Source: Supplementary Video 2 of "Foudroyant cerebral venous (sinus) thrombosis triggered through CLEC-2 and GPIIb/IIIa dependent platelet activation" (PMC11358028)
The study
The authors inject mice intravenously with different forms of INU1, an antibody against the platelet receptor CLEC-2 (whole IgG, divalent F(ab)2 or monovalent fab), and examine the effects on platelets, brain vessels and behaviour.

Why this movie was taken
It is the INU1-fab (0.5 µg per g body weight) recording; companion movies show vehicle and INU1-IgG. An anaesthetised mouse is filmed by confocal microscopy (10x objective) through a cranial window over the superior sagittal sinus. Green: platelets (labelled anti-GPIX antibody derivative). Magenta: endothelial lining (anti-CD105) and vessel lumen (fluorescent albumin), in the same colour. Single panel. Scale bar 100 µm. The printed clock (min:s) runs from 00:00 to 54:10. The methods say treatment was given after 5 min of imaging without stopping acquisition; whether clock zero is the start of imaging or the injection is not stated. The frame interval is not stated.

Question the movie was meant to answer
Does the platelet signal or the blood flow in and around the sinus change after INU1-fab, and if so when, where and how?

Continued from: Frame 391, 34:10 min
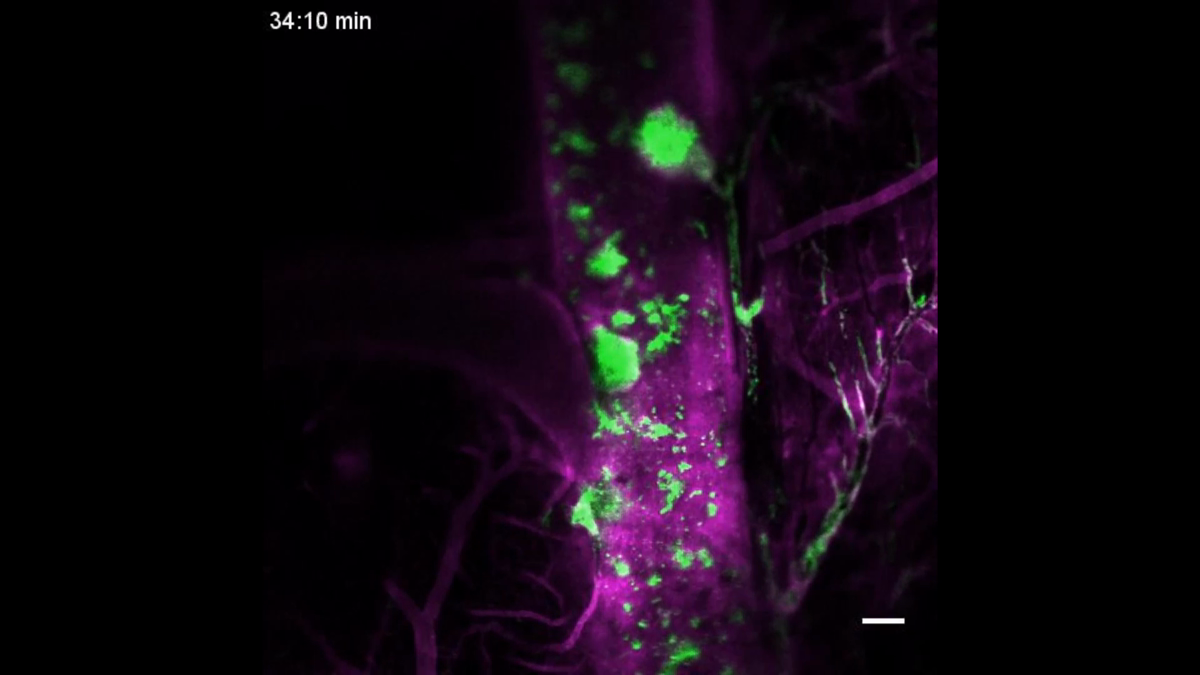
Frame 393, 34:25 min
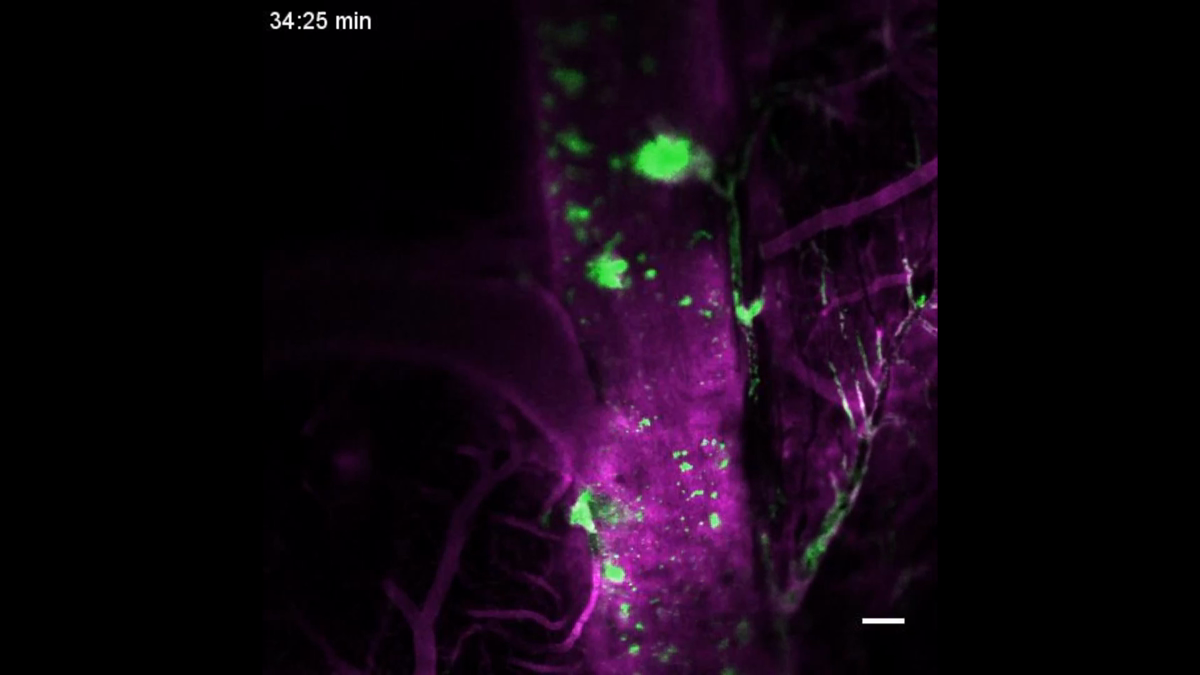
The dense confluence thrombus has detached from the sinus, most likely as an embolus. It is intact at 34:15 and gone by 34:25, along with the branched mass, the band near the side vein and many neighbouring clusters, some beyond the wall deposit. The change begins slightly earlier: by 34:15 albumin beside the thrombus has dimmed by about 15% and the band has broken into pieces. The blood stream therefore altered before the core left, so a flow surge is a plausible trigger. Vessel outlines and nearby deposits stay sharp, so a focus shift cannot explain the loss; albumin now fills the space. No fragment is caught leaving, but normal drainage would carry it toward the heart and lungs. My earlier "firm" core was cohesive, not firmly anchored: platelet contraction may have strengthened its internal links more than its wall attachment.

The tributary plug survives but flattens and swings about 45 µm toward the side-vein confluence, and one large wall cluster shifts nearly 30 µm the same way. A flow surge, transient reversal or elastic recoil could have moved them. The wall deposit and the small distant clusters hold, so attachment varies by site. Albumin brightens again in the small vein beside the wall deposit, consistent with rerouted flow.

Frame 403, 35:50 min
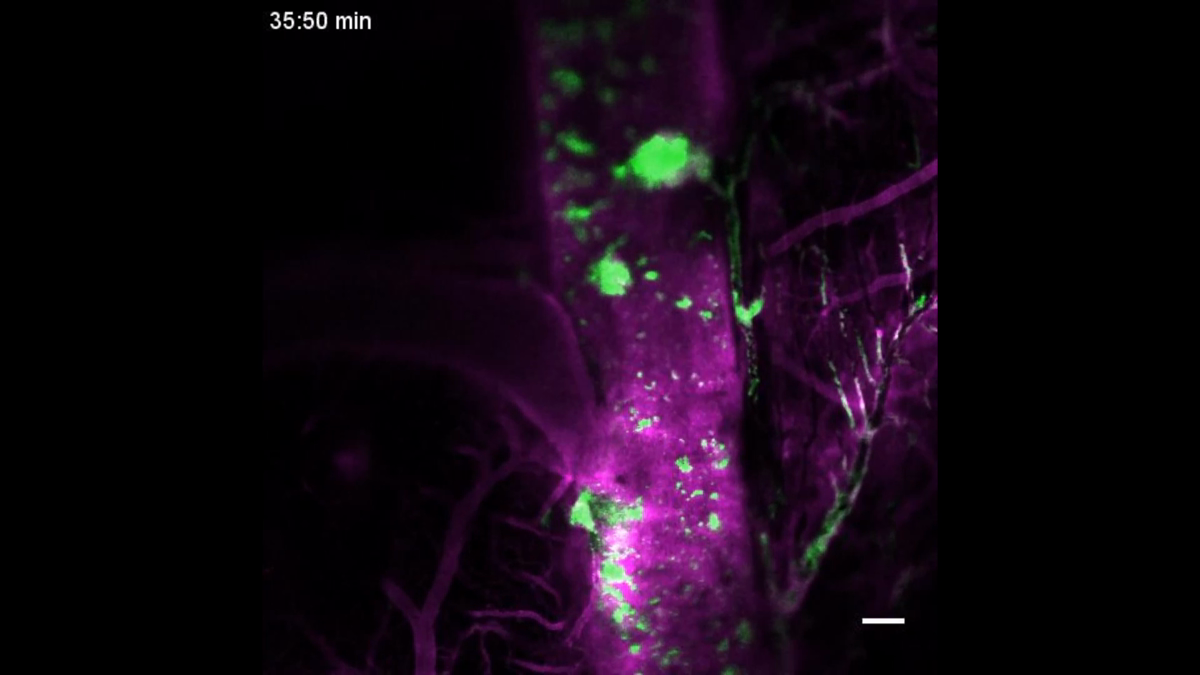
Platelets are re-seeding the sinus within a minute of the thrombus leaving, so detachment has not ended the prothrombotic state. Fine new clusters appear across the sinus near the side-vein confluence by about 35:05 and hold position to 35:50, so they are attached for now. Two older specks nearby merge into one cluster. The exposed wall may carry residual fibrinogen or activated platelets that favour recapture, though this is a guess.

The wall deposit beside the side-vein mouth again builds a strand roughly 100 µm into the lumen. Just past it, albumin brightens from 34:40 and platelet clusters multiply along the wall. The strand probably shelters a slow, plasma-rich pocket where platelets gather. The adjoining small vein dims later, by 35:50, perhaps as its plasma empties into this pocket and red cells replace it.

The tributary plug first advances another 20 µm toward the confluence by 34:40, then from about 35:30 swings back nearly 20 µm. The large wall cluster also advances, by about 15 µm, but does not return. Elastic recoil or a weaker push on the plug could explain its retreat, while the wall cluster seems to have re-anchored. The sinus remains visibly unoccluded.

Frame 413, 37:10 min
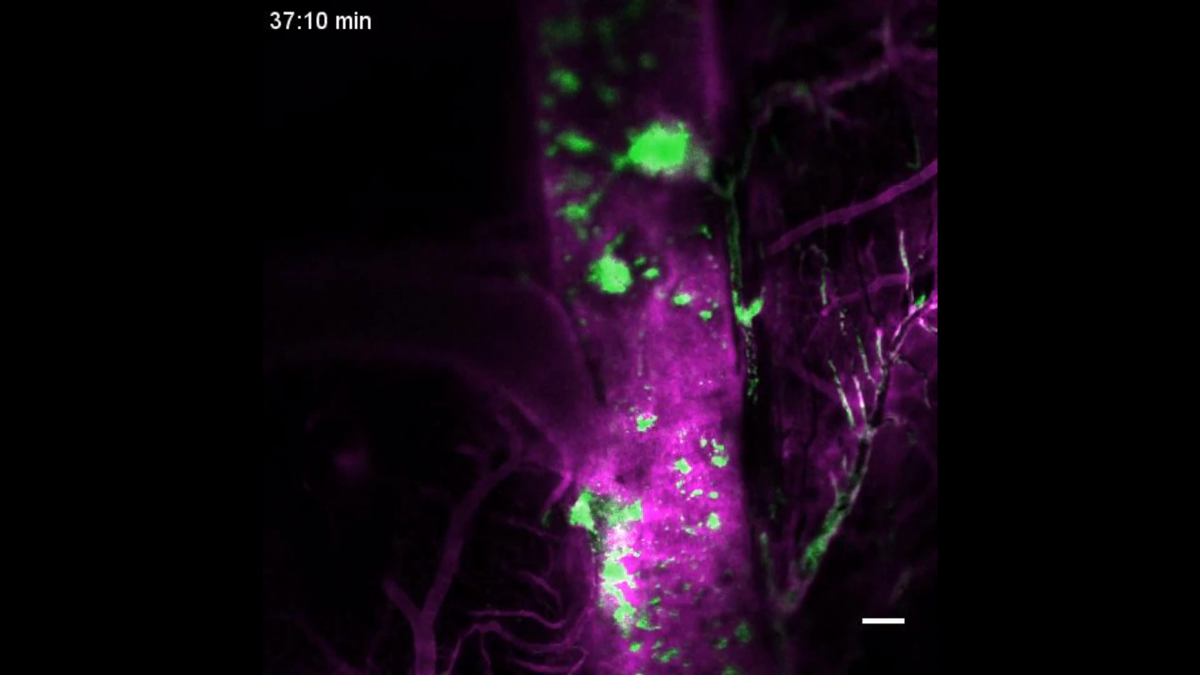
Flow in the sinus is reorganising again, and the newest platelet deposits are not holding. Most of the fine specks that re-seeded the sinus near the side-vein confluence fade or vanish between about 36:05 and 37:10, while a larger cluster beside them stays. At least one slides away from the confluence before it disappears, and another is drawn into a faint streak along the sinus, so flow probably sheared them off before they recruited enough neighbours. Their attachment was only brief.

Albumin brightens progressively along the sinus in the same direction and reaches the large wall cluster by 37:10, curling around its small neighbours. The broad side vein does not brighten, so this is not a uniform signal increase. Slower, plasma-rich, red-cell-poor flow or rerouted inflow could explain it.

The wall deposit keeps its strand this time, and platelets persist in the bright pocket behind it. The tributary plug retreats roughly 25 µm more from the confluence, mostly before 36:45, and then stops. Specks, albumin and plug all shift the same way, which suggests that drag now points away from the confluence, though slow elastic recovery of the plug may add to it. The sinus remains visibly open.

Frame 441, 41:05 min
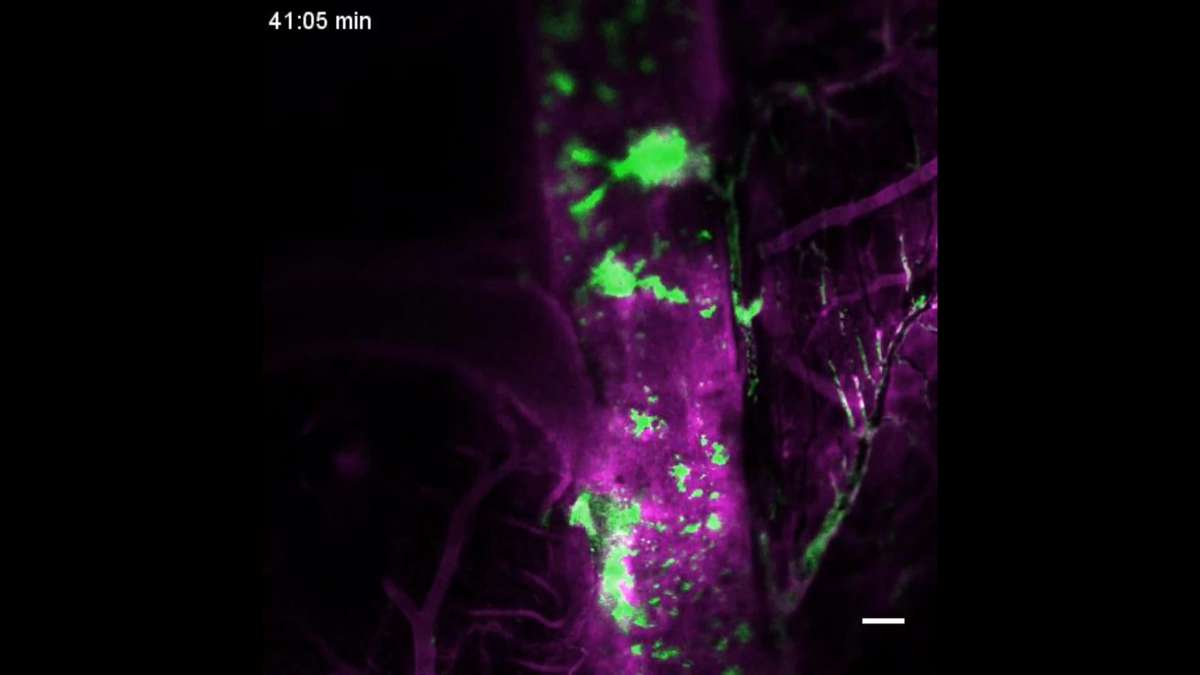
Platelets are now linking neighbouring deposits into larger thrombi. Beside the large wall cluster, a row of small clusters keeps its spacing while a new one brightens between them. By 39:10 they form a continuous strand, which by 39:35 joins the large cluster to make a mass about 250 µm across. The original clusters barely move, so the gaps were filled mainly by capture. One source is visible: a small cluster near the side-vein confluence lets go after 38:35 and slides about 240 µm toward the strand in 25 s, and the strand gains a new tip where it arrives. At about 10 µm/s it was probably rolling along the wall or carried in a very slow stream.

The tributary plug likewise thickens two arms toward neighbouring clusters. A cluster near the confluence becomes star-shaped and gains satellites, and platelets fill the pocket behind the wall deposit.

Albumin dims beyond the wall deposit from about 38:25 but stays bright nearer the confluence. Then, between 40:55 and 41:05, it drops by 10–15% along this stretch and the plug moves about 17 µm toward the confluence with both arms still attached. A surge of red-cell-rich blood would explain both. The strand spans only part of the sinus, without visible occlusion.

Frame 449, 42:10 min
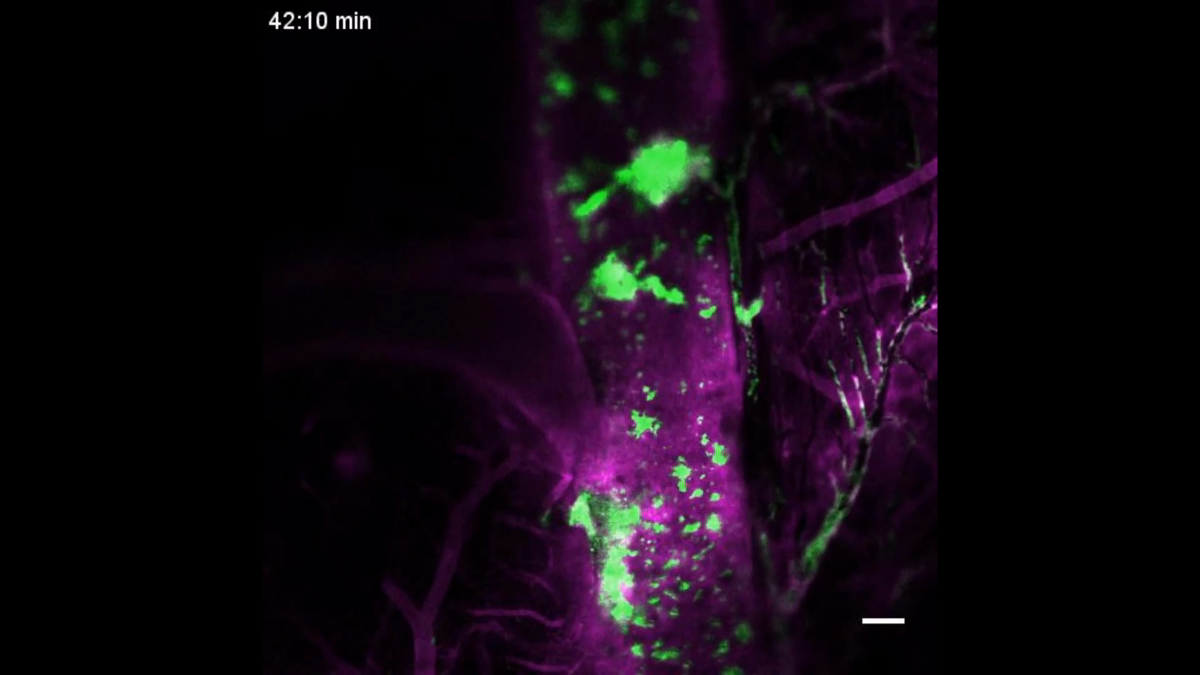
The tributary plug is being dragged toward the side-vein confluence, and one of the bridges it had just built gives way. The plug was already moving at 41:05 with both arms attached; by 41:15 one arm loses its bright platelet cluster and leaves only haze, while the other keeps its outer end nearly fixed. The plug's centre then shifts about 30 µm further by 42:10, mostly before 41:30. Because movement came first, drag probably tore the tether, rather than tether loss freeing the plug. The lost arm may have folded in, left the optical section or embolised. My last note overstated the arms as lasting links.

Blood streams change with it. Albumin falls by a further 15–30% along the sinus by about 41:40, while vessels outside the sinus stay constant, so red-cell-rich blood probably surged in and pushed the plug. Distant clusters and the large wall cluster hold, so this is not tissue drift.

The wall-cluster strand stays intact. Fine platelet specks become more numerous between it and the star-shaped cluster, suggesting fresh seeding. There is no visible occlusion.

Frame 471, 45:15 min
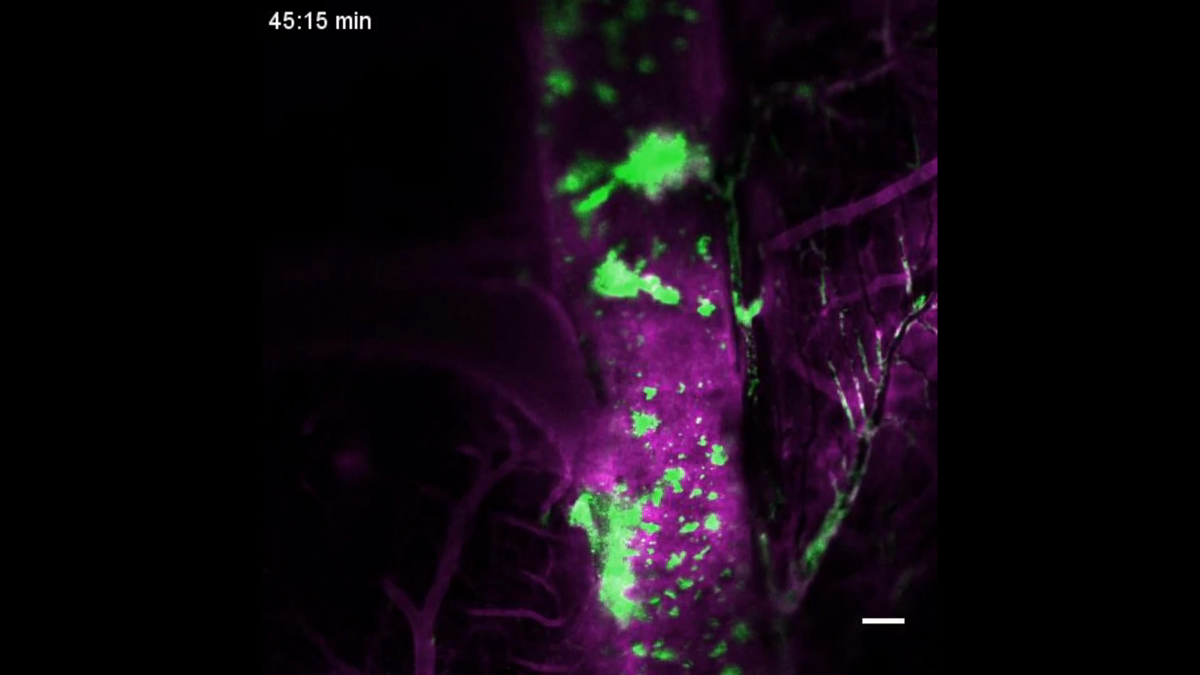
The platelet deposits are consolidating while plasma-rich blood again spreads along the sinus. The large wall cluster takes in its nearby satellites, and its lobed strand fuses and shortens slightly by 44:40. Contraction alongside local recruitment fits this better than growth alone. Near the side-vein confluence, the star-shaped cluster becomes more compact and many small clusters persist, so this seeding has held better than the earlier round. Platelets also fill gaps in the wall deposit's strand and pocket.

The tributary plug slowly retreats nearly 20 µm from the confluence, again partly reversing its displacement, while platelets brighten at the site of its lost arm. Slow recoil, reduced drag or rebuilding of that tether could each explain this.

Albumin brightens from about 43:45 and reaches the wall cluster by 45:15, while the broad side vein dims slightly. The plug's retreat and this brightening run together, as they did after the thrombus detached, which supports alternating phases of slower, red-cell-poor flow rather than a uniform signal increase. The sinus remains narrowed without visible closure.

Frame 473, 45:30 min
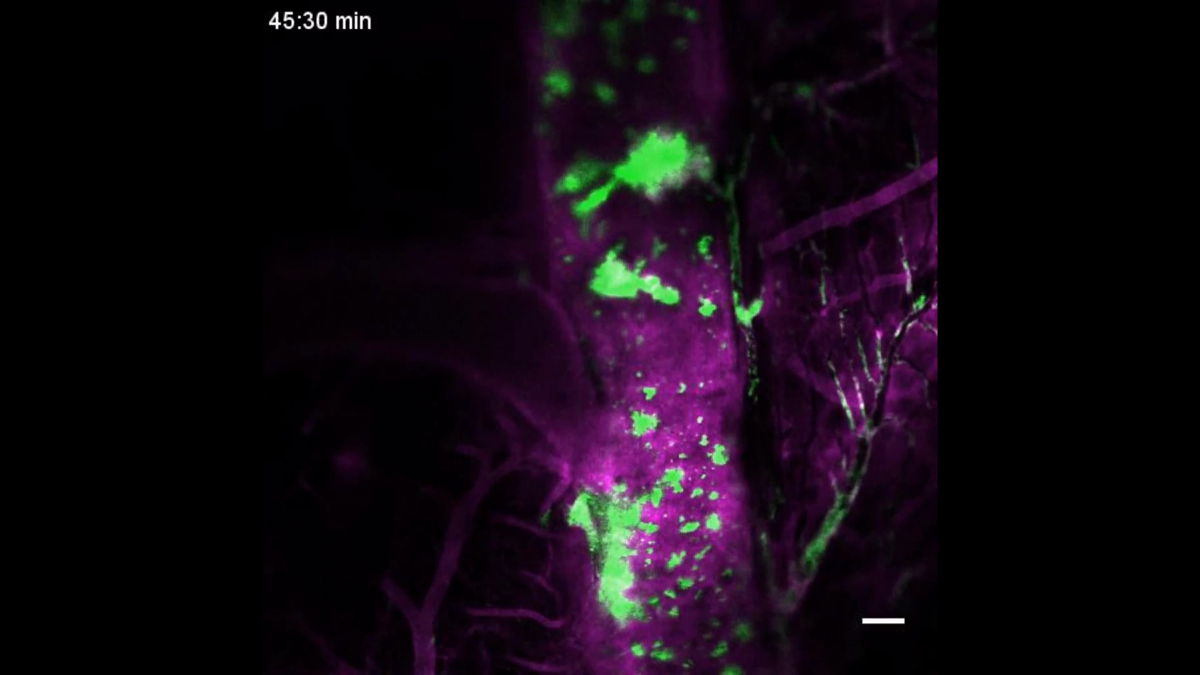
Blood is being redistributed locally while the thrombi hold. Albumin brightens in the small vein joining beside the wall deposit, first near its mouth at 45:25 and then farther along it by 45:30. Over the same seconds it dims slightly and becomes patchier in the sinus between the wall cluster and the star-shaped cluster, so the signal has not risen everywhere. Plasma-rich blood is probably pooling in or backing up into the small vein, while more red cells enter that stretch of sinus. A small change in pressure between the vein and the sinus could do this, but flow direction cannot be read here.

This vein also brightened when the confluence thrombus detached, but no platelet mass is lost now, so its filling can change without a visible embolus. The plug, wall cluster, strand and small clusters keep their positions and shapes, which shows that these attachments withstand this fluctuation. The sinus remains visibly unoccluded.

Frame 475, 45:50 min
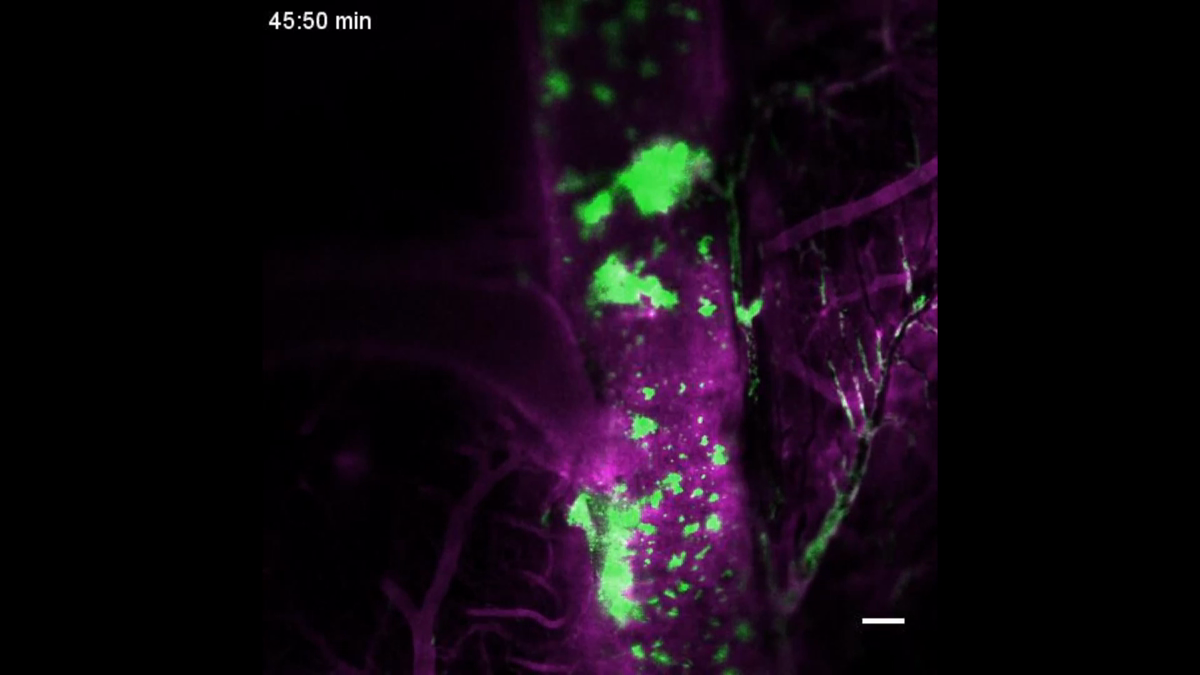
The tributary plug has lurched toward the side-vein confluence again. It starts by 45:40, moving about 13 µm while the platelets rebuilt at its lost arm are still present. By 45:50 it has moved about 35 µm in all and become rounder, and those platelets have faded to haze. The remaining arm shortens into a lump nearly separate from the plug. As in the earlier jump, movement precedes tether loss, so drag probably tore the links; the lost platelets may have embolised or left the section. My last note's claim that these attachments withstand flow fluctuation therefore held for only seconds.

Blood streams change in the same step. Albumin falls by roughly 15% along the sinus between the wall deposit and the wall cluster and fades again in the small vein, but spreads into the broad side vein's mouth. Vessels outside the sinus keep their brightness. A surge of red-cell-rich blood that pushes plasma back into the side vein would fit, although flow direction cannot be read. The wall cluster's edge spreads slightly the plug's way, yet smaller clusters stay put, which argues against tissue drift. The sinus remains visibly unoccluded.

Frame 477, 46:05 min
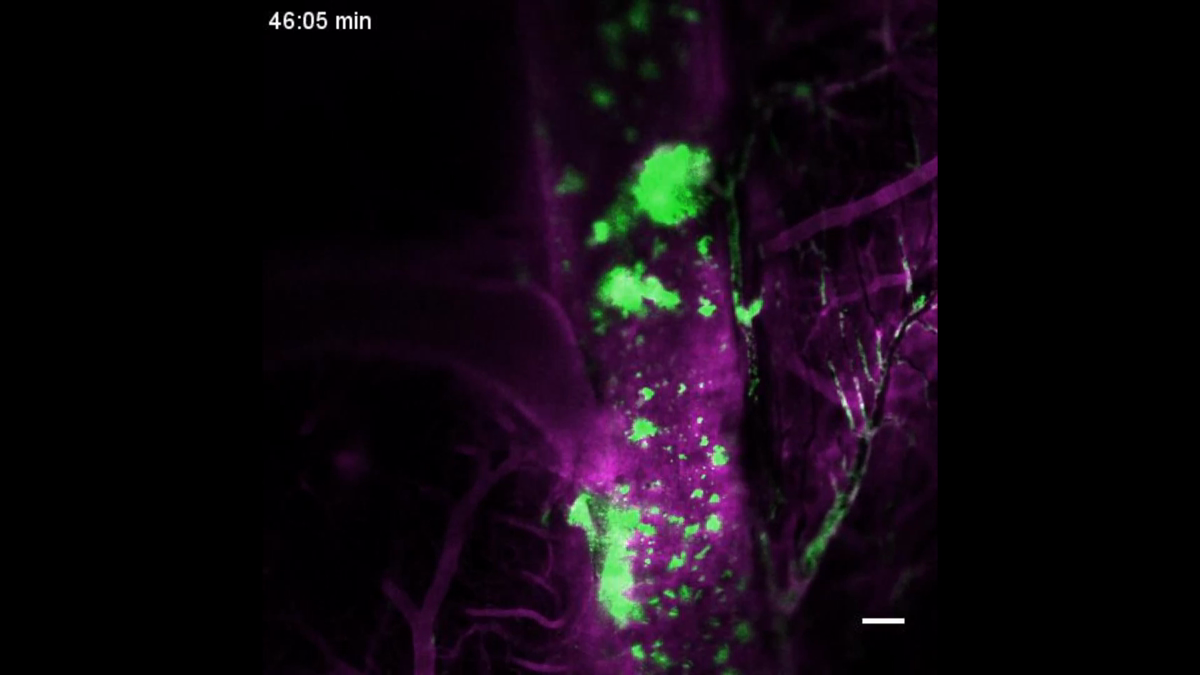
The flow disturbance from the last note is still stripping platelets from the sinus and reshaping the larger thrombi. Beside the wall deposit's strand, a linked row of clusters tears loose by 45:55: its pieces swing tens of micrometres the same way as the plug, then shrink to small remnants by 46:05 while neighbours hold. Its links failed under drag, and its platelets were probably carried off piecemeal. Farther along, bright clusters at the sinus edge on the side-vein side persist at 45:55 but are gone by 46:05. However, the nearby wall outline also shifts and blurs, so those distant clusters may have left the optical section with the wall rather than embolised.

The tributary plug moves roughly 25 µm more, toward the confluence and away from the side-vein side, and the wall cluster shifts nearly 20 µm in the same direction. The plug's nearly separate lump shrinks and follows, trailing haze, so a loose tether still links them while platelets are shed or move out of section. The wall cluster fills its albumin-containing notch and becomes more compact, probably through deformation and contraction, perhaps with some recruitment. Albumin still fills the sinus around them, with no visible closure.

